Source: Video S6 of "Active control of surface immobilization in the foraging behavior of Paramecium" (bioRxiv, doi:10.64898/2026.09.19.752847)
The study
Paramecium, a single-celled freshwater ciliate that swims with its cilia and feeds on bacteria, is sometimes found immobile on surfaces. The authors ask why and how, using cell tracking, drugs, mutants, high-speed imaging and flow measurements.

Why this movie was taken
Earlier authors reported inactive or attached cells after washing into simple salt solutions. Here P. tetraurelia (strain 51) were moved one by one through clean drops of solution (1 mM CaCl2, 4 mM KCl, Tris buffer, pH 7) to carry over as few bacteria as possible, then filmed in a drop between glass coverslips. They are probably starved, late stationary-phase cells, as in the matching figure. Transmitted light, no fluorescent marker, probably 20x. The label "Top" presumably means the upper glass surface. The first and last frames, both labelled "Top", have different framing and appear to show different cells, so the file is probably several clips joined; clips from the bottom surface may be included. Frame interval, playback speed and scale are not given.

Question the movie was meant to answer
What do the cell body and the cilia do when a washed cell is at a glass surface without bacteria?

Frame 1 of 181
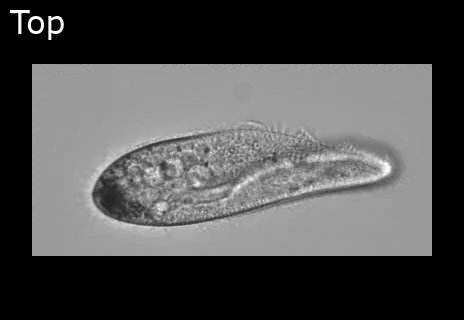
A single *Paramecium* lies at what is presumably the upper glass surface, and its stiff cortex carries several thousand cilia. Somatic cilia normally beat in metachronal waves that drive the cell forward in a helix. Calcium entering through voltage-gated channels in the ciliary membrane reverses the beat, so membrane potential steers the cell. Denser cilia of the oral apparatus draw water and bacteria toward the cytostome, where food vacuoles form. With few bacteria carried over, the experiment asks whether a cell at bare glass stops, and whether all its cilia stop or only some.

The oral groove runs from the narrow end to mid-body, which makes that end anterior, and it continues into what is probably the buccal cavity. Rounded vesicles in the broad posterior half are probably food vacuoles, and the dark mass at the posterior pole is probably accumulated crystals, often reported in starved cells. The body is intact and elongated, with its anterior tip out of focus, perhaps tilted away from the plane.

Distinct curved cilia project along the anterior flank beside the groove, while the posterior bears only a short, faint fringe. This suggests regional differences in ciliary posture or activity, but one frame cannot show whether cilia are beating or whether the cell is attached, resting or gliding.

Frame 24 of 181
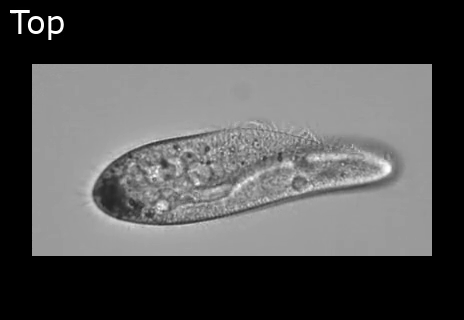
The cell holds its place while some of its cilia keep working, so immobility here is not a general ciliary arrest. Both poles and the body outline stay fixed, yet the curved cilia on the flank beside the oral groove change shape repeatedly, as beating cilia would. The lining of the buccal cavity also shifts, probably from oral cilia still beating. The posterior fringe changes far less, fitting quiet or weakly moving cilia, though fast beating could blur away. What holds the body is not visible; contact of stilled cilia with the glass is one possibility.

A round vesicle swells in the anterior part, beginning near small dark spots and then persisting. It is probably the anterior contractile vacuole filling with water that enters osmotically from this dilute medium; no emptying is seen yet. Granules and probable food vacuoles shift and change shape, consistent with cytoplasmic streaming. The cell is therefore stationary but physiologically active.

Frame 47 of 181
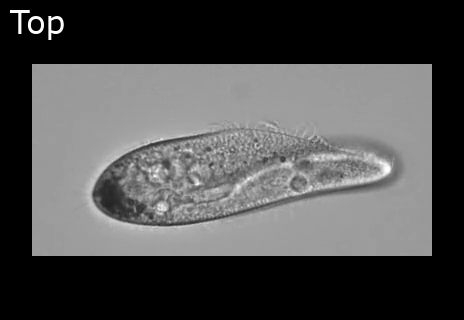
The cell stays parked while its ciliary beating and water balance both continue. The two poles and the outline hold position, so whatever force the moving cilia produce is either balanced or resisted by an anchor not visible here. On the flank beside the oral groove, groups of curved cilia keep changing posture and place along the margin, as in a metachronal wave, though the sampling is too sparse to give its direction or rate. The buccal lining alternates between different appearances, which supports beating oral cilia. No new food vacuole is seen to detach, as might be expected with few bacteria.

The anterior vesicle enlarges slightly further without emptying, strengthening its identification as a contractile vacuole in its filling phase. In *Paramecium*, proton pumping in the surrounding membranes is known to drive this water collection.

Small granules move modestly, but the larger posterior vacuoles largely hold their places, so cytoplasmic streaming looks slow or local here.

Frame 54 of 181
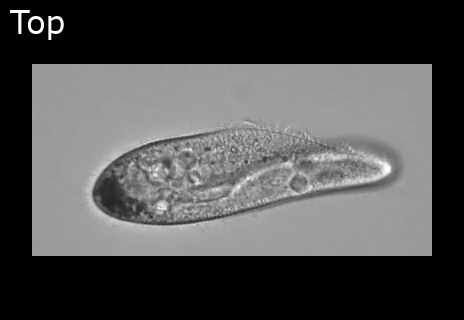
The cell remains parked with its oral cilia apparently active, so the feeding apparatus has not shut down although few bacteria should be present. The bright space in the buccal cavity narrows, widens and changes contour between neighbouring frames, while the surrounding cytoplasm and body outline barely move. That restricts the fast motion to the cavity and fits bundles of oral cilia sweeping through it, rather than a vacuole forming, since nothing detaches from its inner end. Cilia on the flank beside the groove also change posture from frame to frame, whereas the posterior fringe shows no comparable strokes. Activity therefore still looks regional, although the sampling cannot give beat frequency or show whether water is being drawn in.

The anterior contractile vacuole persists with little clear growth and does not empty. Small dark granules and the posterior vacuoles rearrange only slightly, consistent with slow local streaming or small shifts in depth.

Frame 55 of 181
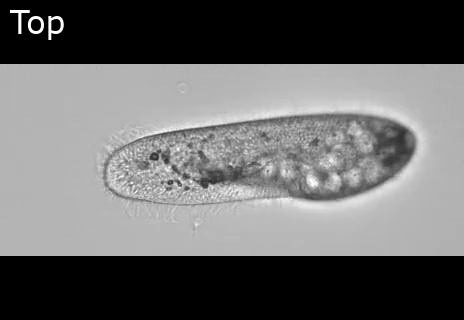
The movie now turns to a different *Paramecium*, so nothing between these two frames is a response by the first cell. The densest dark mass again lies beside crowded vesicles, probably crystals next to food vacuoles at the posterior pole, which makes the opposite, rounded end anterior. That orientation is provisional until the cell moves or its oral cilia show a stroke.

This cell displays long, separate cilia around the anterior end and along the adjoining flanks, while few are resolved posteriorly. The anterior cortex and its cilia are in focus and the posterior is blurred, so the cell probably lies tilted with its front nearer the focal plane, presumably the glass. That posture would let anterior cilia touch the surface, but the blur could also hide posterior cilia. Sharp cilia may be still or slow; one frame cannot tell. Dark material extends toward the mid-body indentation, probably near the oral region. A faint rounded profile with dark spots at its rim lies about a third of the way back, near the flank away from that indentation. It may be the anterior contractile vacuole with its filling canals, though one frame cannot confirm this.

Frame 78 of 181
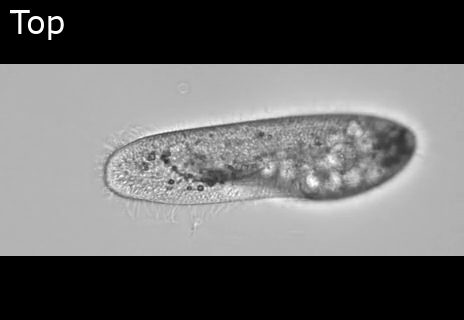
This second cell stays parked while it discharges water and while its cilia behave differently by region. The rounded profile in the anterior third, near the flank away from the groove, holds until frame 59 and is lost within about three frames, as cortex-like texture and the dark spots at its rim close over the site. That is probably the anterior contractile vacuole emptying; a coincident focus change is unlikely, because nothing around it changes so abruptly.

Along the anterior flank beside the oral groove, long separate cilia keep almost the same postures throughout, so they are nearly stilled and could be touching the glass, though contact is not visible. A particle at their tips also stays, but it may be stuck to the glass. Around the anterior tip itself the cilia are active, standing out in some frames and folding into an arc against the cell in others. At mid-body, the rear margin of the groove shows bands that recur about every 15 frames and seem to travel toward the posterior, as metachronal waves would. Paramecium cilia beat at about 20 Hz in other work [PMC9946239], so that pace and direction may be products of sampling.

The slit-like profile deeper in, probably the buccal cavity, goes slowly from a lens shape to a toothed contour that then persists, which is weak evidence for oral beating. Posterior cilia remain poorly resolved. Small granules rearrange gradually while the probable food vacuoles stay, and no new food vacuole is seen.

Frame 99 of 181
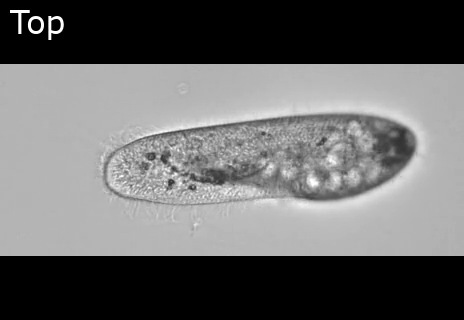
The second cell remains parked, and its anterior contractile vacuole probably begins to refill. From about frame 82 to 85, dark spots and a bright rim return where the rounded profile was lost, and by frame 99 they enclose a small vesicle about a third of the way back. Loss and return at one fixed site fit an emptying and refilling cycle better than vesicles drifting through focus, although the outline is faint. Water balance therefore continues in the immobile cell.

Ciliary activity is still divided by region. The cilia on the anterior flank beside the groove hold their postures almost unchanged, and those on the opposite anterior flank shift only modestly. Cilia around the tip keep alternating between projecting and folded postures, so they are beating. The particle among the groove-side cilia has not moved, but another in open water is equally fixed, so both may be stuck to the glass and say little about the cilia. Bands at the rear margin of the groove keep recurring, which supports working cilia near the mouth, while the toothed contour deeper in persists. Along the posterior flank, faint oblique striations come and go at the margin, perhaps metachronal waves, though defocus makes this tentative.

Small anterior granules draw together gradually while the food vacuoles barely move, consistent with slow, local cytoplasmic streaming. No food vacuole forms.

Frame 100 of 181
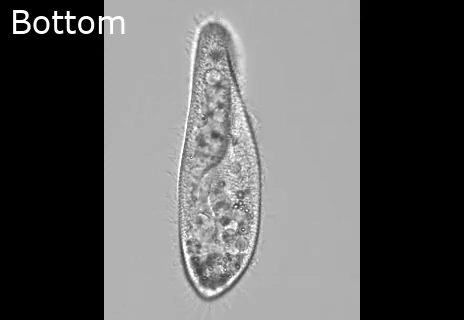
The movie cuts to a third *Paramecium*, now at what is presumably the lower glass, so no change here is a response by the second cell. The comparison matters because *Paramecium* is slightly denser than water: a cell parked under the upper glass needs adhesion or thrust to stay there, whereas this one could partly rest under its own weight.

The oral groove runs from the narrow end to mid-body and curves into the probable buccal cavity, which makes the narrow end anterior. Dark, granular material, probably including crystals, packs the opposite pole beside rounded vesicles that are probably food vacuoles. Two structures could be the anterior contractile vacuole: a clear round vesicle near the front, and a curved outline with a dark spot on its rim near the flank away from the groove, about a third of the way back. The second matches the site of the vacuole in the earlier cells.

Separate cilia show along one flank, and longer ones fan from the posterior pole, probably the caudal tuft, known to be rather stiff in *Paramecium*. Resolved cilia are thus not confined to the anterior here, but one frame cannot show which beat or whether the cell is attached.

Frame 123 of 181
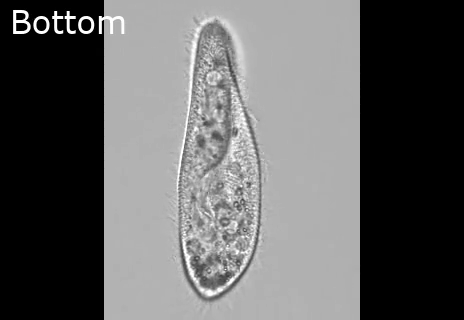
The third cell also stays parked while much of its ciliature keeps working, so the mix of immobility and beating is not peculiar to cells labelled "Top". Both poles and the outline hold position, apart from one slight jerk of the rear. On the groove side of the anterior tip, ciliary bands start at the tip and travel back along the margin, recurring every five to six frames with great regularity. Farther back on the same flank, tufts of bent cilia appear at successive places and flatten again. These are metachronal waves of steadily beating cilia. The frames probably undersample a beat of about 20 Hz [PMC9946239], so the apparent pace and backward direction are provisional. The buccal lining also changes contour repeatedly, probably from beating oral cilia. Cilia on the far side of the tip, on the opposite flank and in the caudal fan change less, so they may be quiet, and some could hold the glass; weight alone could also help keep the cell in place.

Oblique striations come and go over the body beside the buccal cavity, perhaps rows of cilia moving on the surface. Small crystals and granules rearrange slightly, consistent with slow streaming. The bright anterior vesicle neither swells nor empties. The curved outline near the flank away from the groove persists while dark material slides along it, so it remains a contractile vacuole candidate. No food vacuole is seen to form.

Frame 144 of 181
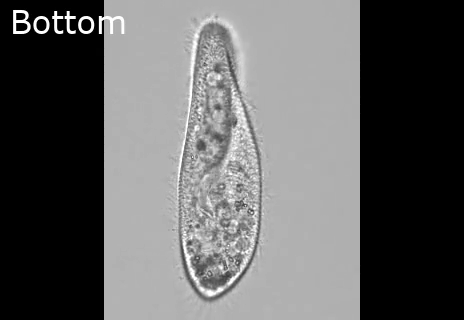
The third cell stays parked but probably expels water, so osmotic work goes on without locomotion. The curved outline near the flank away from the groove, about a third of the way back, breaks up abruptly after frame 123 and is gone by about frame 127, with granular texture closing over the site. Its surroundings and the body outline barely change, so this is probably the anterior contractile vacuole emptying rather than a shift of focus. No refilling is clear by frame 144. The bright vesicle nearer the front is unaffected and is therefore probably another kind of vacuole.

The cytoplasm circulates slowly. A dark granule at the edge of the oral groove creeps toward the anterior by about 1% of body length, while a larger one deeper in the front half drifts slightly toward the posterior, and a compact cluster of small crystals or granules loosens into a chain. Opposite drifts inside an unmoving outline fit cyclosis, the slow endoplasmic flow known in *Paramecium*.

The regular waves on the groove side of the tip continue, bent tufts keep appearing and flattening along that flank, and the buccal lining keeps changing, so both sets of cilia still work. The striations beside the buccal cavity recur, as active ciliary rows would, though part of the pattern may be fixed cortex. Cilia on the opposite flank change less. No new food vacuole is seen.

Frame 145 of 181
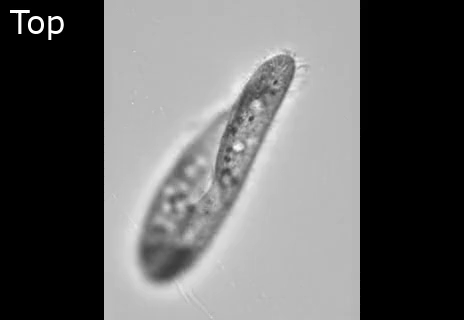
The movie turns to a fourth *Paramecium*, again labelled "Top", so no difference from the third cell is a response. This cell appears to hang obliquely, with its anterior at or near the glass and its posterior away from it. The anterior cortex and granules are sharp, while the posterior, with its dark mass of probable crystals and its probable food vacuoles, is strongly blurred. Fine streaks and specks outside the cell are also sharp; if they lie on the glass, the anterior is at the surface. That resembles the second cell, but not the first, whose anterior tip was defocused. Anchorage through anterior cilia would fit this posture, although thrust toward the glass could also produce it.

Separate, bent cilia show around the anterior tip, whereas posterior cilia could be hidden by defocus. The oral groove runs to mid-body and into the probable buccal cavity. Two clear anterior vesicles could be contractile or food vacuoles. One frame cannot show attachment or beating.

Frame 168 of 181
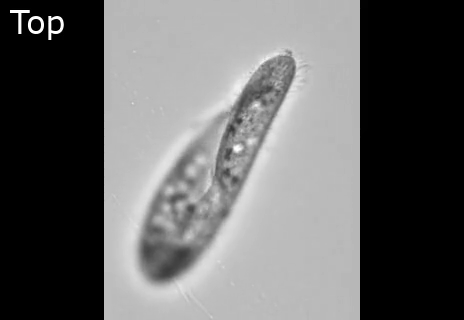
The fourth cell stays parked obliquely, anterior near the glass and posterior away from it, while ciliary activity again differs by region. The outline and the tilt, shown by the consistently defocused posterior, hold steady, and the sharp specks outside stay fixed, as material stuck to the glass would. Because *Paramecium* is slightly denser than water, something must support this cell under the upper glass: anterior adhesion fits, but steady thrust is not excluded.

Metachronal waves run without pause on the groove side. Dark ciliary tufts start around the tip and move back along the groove-side margin, a new one every four to five frames, and fainter bands on the blurred groove-side flank farther back keep the same pace. The cell is thus exerting ciliary force while it stays still, although undersampling could alter the apparent pace and direction. The inner end of the groove narrows and opens repeatedly, probably from beating oral cilia. On the anterior flank away from the groove, separate cilia, including a hooked one beside the tip, largely keep their posture. These quiet cilia are candidates for an anchor, although contact is not visible.

Dark anterior granules rearrange or fade from focus, consistent with slow streaming. Neither clear anterior vesicle shows a convincing filling-and-emptying cycle, and no food vacuole is seen to form.

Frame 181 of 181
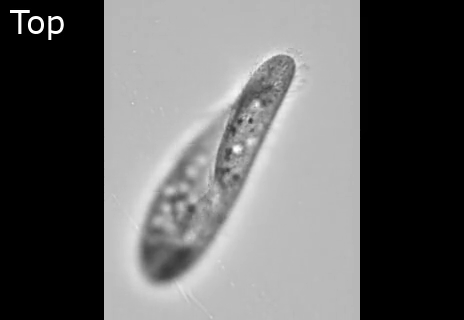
The fourth cell stays parked obliquely to the end of the clip, still with working cilia and slow internal transport. Its outline and tilt hold, the posterior remaining out of focus. The waves around the tip and back along the groove side keep recurring at the same pace, so the tuft at the tip repeatedly forms, passes back and is replaced; its absence in the last frame is one phase of that rhythm. On the flank away from the groove, the separate cilia still largely hold their places and postures, with only the hooked one beside the tip loosening and blurring somewhat. They are quiet rather than rigid and remain possible anchors, but which cilia hold the glass, if any do, is unresolved; thrust from the beating cilia could also keep the cell there.

The lining at the inner end of the groove keeps changing contour, consistent with oral beating. In the anterior cytoplasm, a loose group of fine granules gives way to two distinct dark granules that then persist, probably carried together or into focus by slow streaming. The brightest anterior vesicle stays the same size, which argues against a contractile vacuole in an active filling phase. No food vacuole forms.

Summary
*Paramecium* swims with somatic cilia and draws food to its mouth with oral cilia, so it can stop travelling without stopping all beating. The movie joins clips of four washed cells: three labelled "Top" (frames 1–54, 55–99, 145–181) and one labelled "Bottom" (100–144). Real time is unknown, and differences between clips are not responses. Each cell held its outline and place throughout its clip. Somatic cilia kept beating in all four: along the groove-side flank of the first and third, at the tip and the rear margin of the groove in the second, and around the tip and groove side of the fourth. In the third and fourth, regular metachronal waves seemed to run back from the tip, recurring every five to six and four to five frames. Other cilia were nearly still, especially on the second cell's groove-side anterior flank and the fourth cell's opposite flank. The buccal region changed contour, probably from oral beating, least clearly in the second cell. Contractile vacuoles probably filled in the first cell (from about frame 5), emptied (59–62) and began refilling (82–99) in the second, and emptied in the third (123–127). Granules drifted slowly, and no new food vacuole was seen. These are parked but living, working cells.

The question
Partly answered. The cell body stays still at the glass, on both labelled surfaces, without bacteria visibly needed to hold it. The cilia are not uniformly arrested: groove-side and tip cilia beat in waves (1–54, 100–144, 145–181), tip cilia beat beside nearly stilled neighbours (55–99), and oral cilia probably keep beating. The movie does not show what holds the cell. Quiet anterior cilia could be anchors, but contact is never visible, and the continuing waves could instead press "Top" cells to the glass; weight could help the "Bottom" one. True beat rates, wave direction and possible residual bacteria are unresolved, because the frames probably undersample the beat.

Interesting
1. Three cells show parts of a contractile vacuole cycle at the same site, about a third of the way back on the side away from the groove. Water balance thus seems to continue during immobility, perhaps at its usual rate. Identity: fairly sure for the first cell, moderately sure for the others; rate: a guess. Test: time the cycles in parked and swimming cells at several osmolarities.

2. Regular waves run while the body stays still, beside patches of quiet cilia. The still body must be resisting or balancing that force, by adhesion or by thrust toward the surface. Waves: sure; which mechanism: a guess. Test: film at high speed with tracer beads, then slow the cilia and see whether "Top" cells fall.

3. The second and fourth cells have a sharp anterior and blurred posterior, suggesting the anterior is nearer the glass; the first cell's anterior tip is blurred instead. Posture may therefore vary. The fourth cell's tilt is fairly sure; an anterior anchor is a guess. Test: view cells from the side, image contacts by interference reflection, and apply gentle flow to find the pivot.

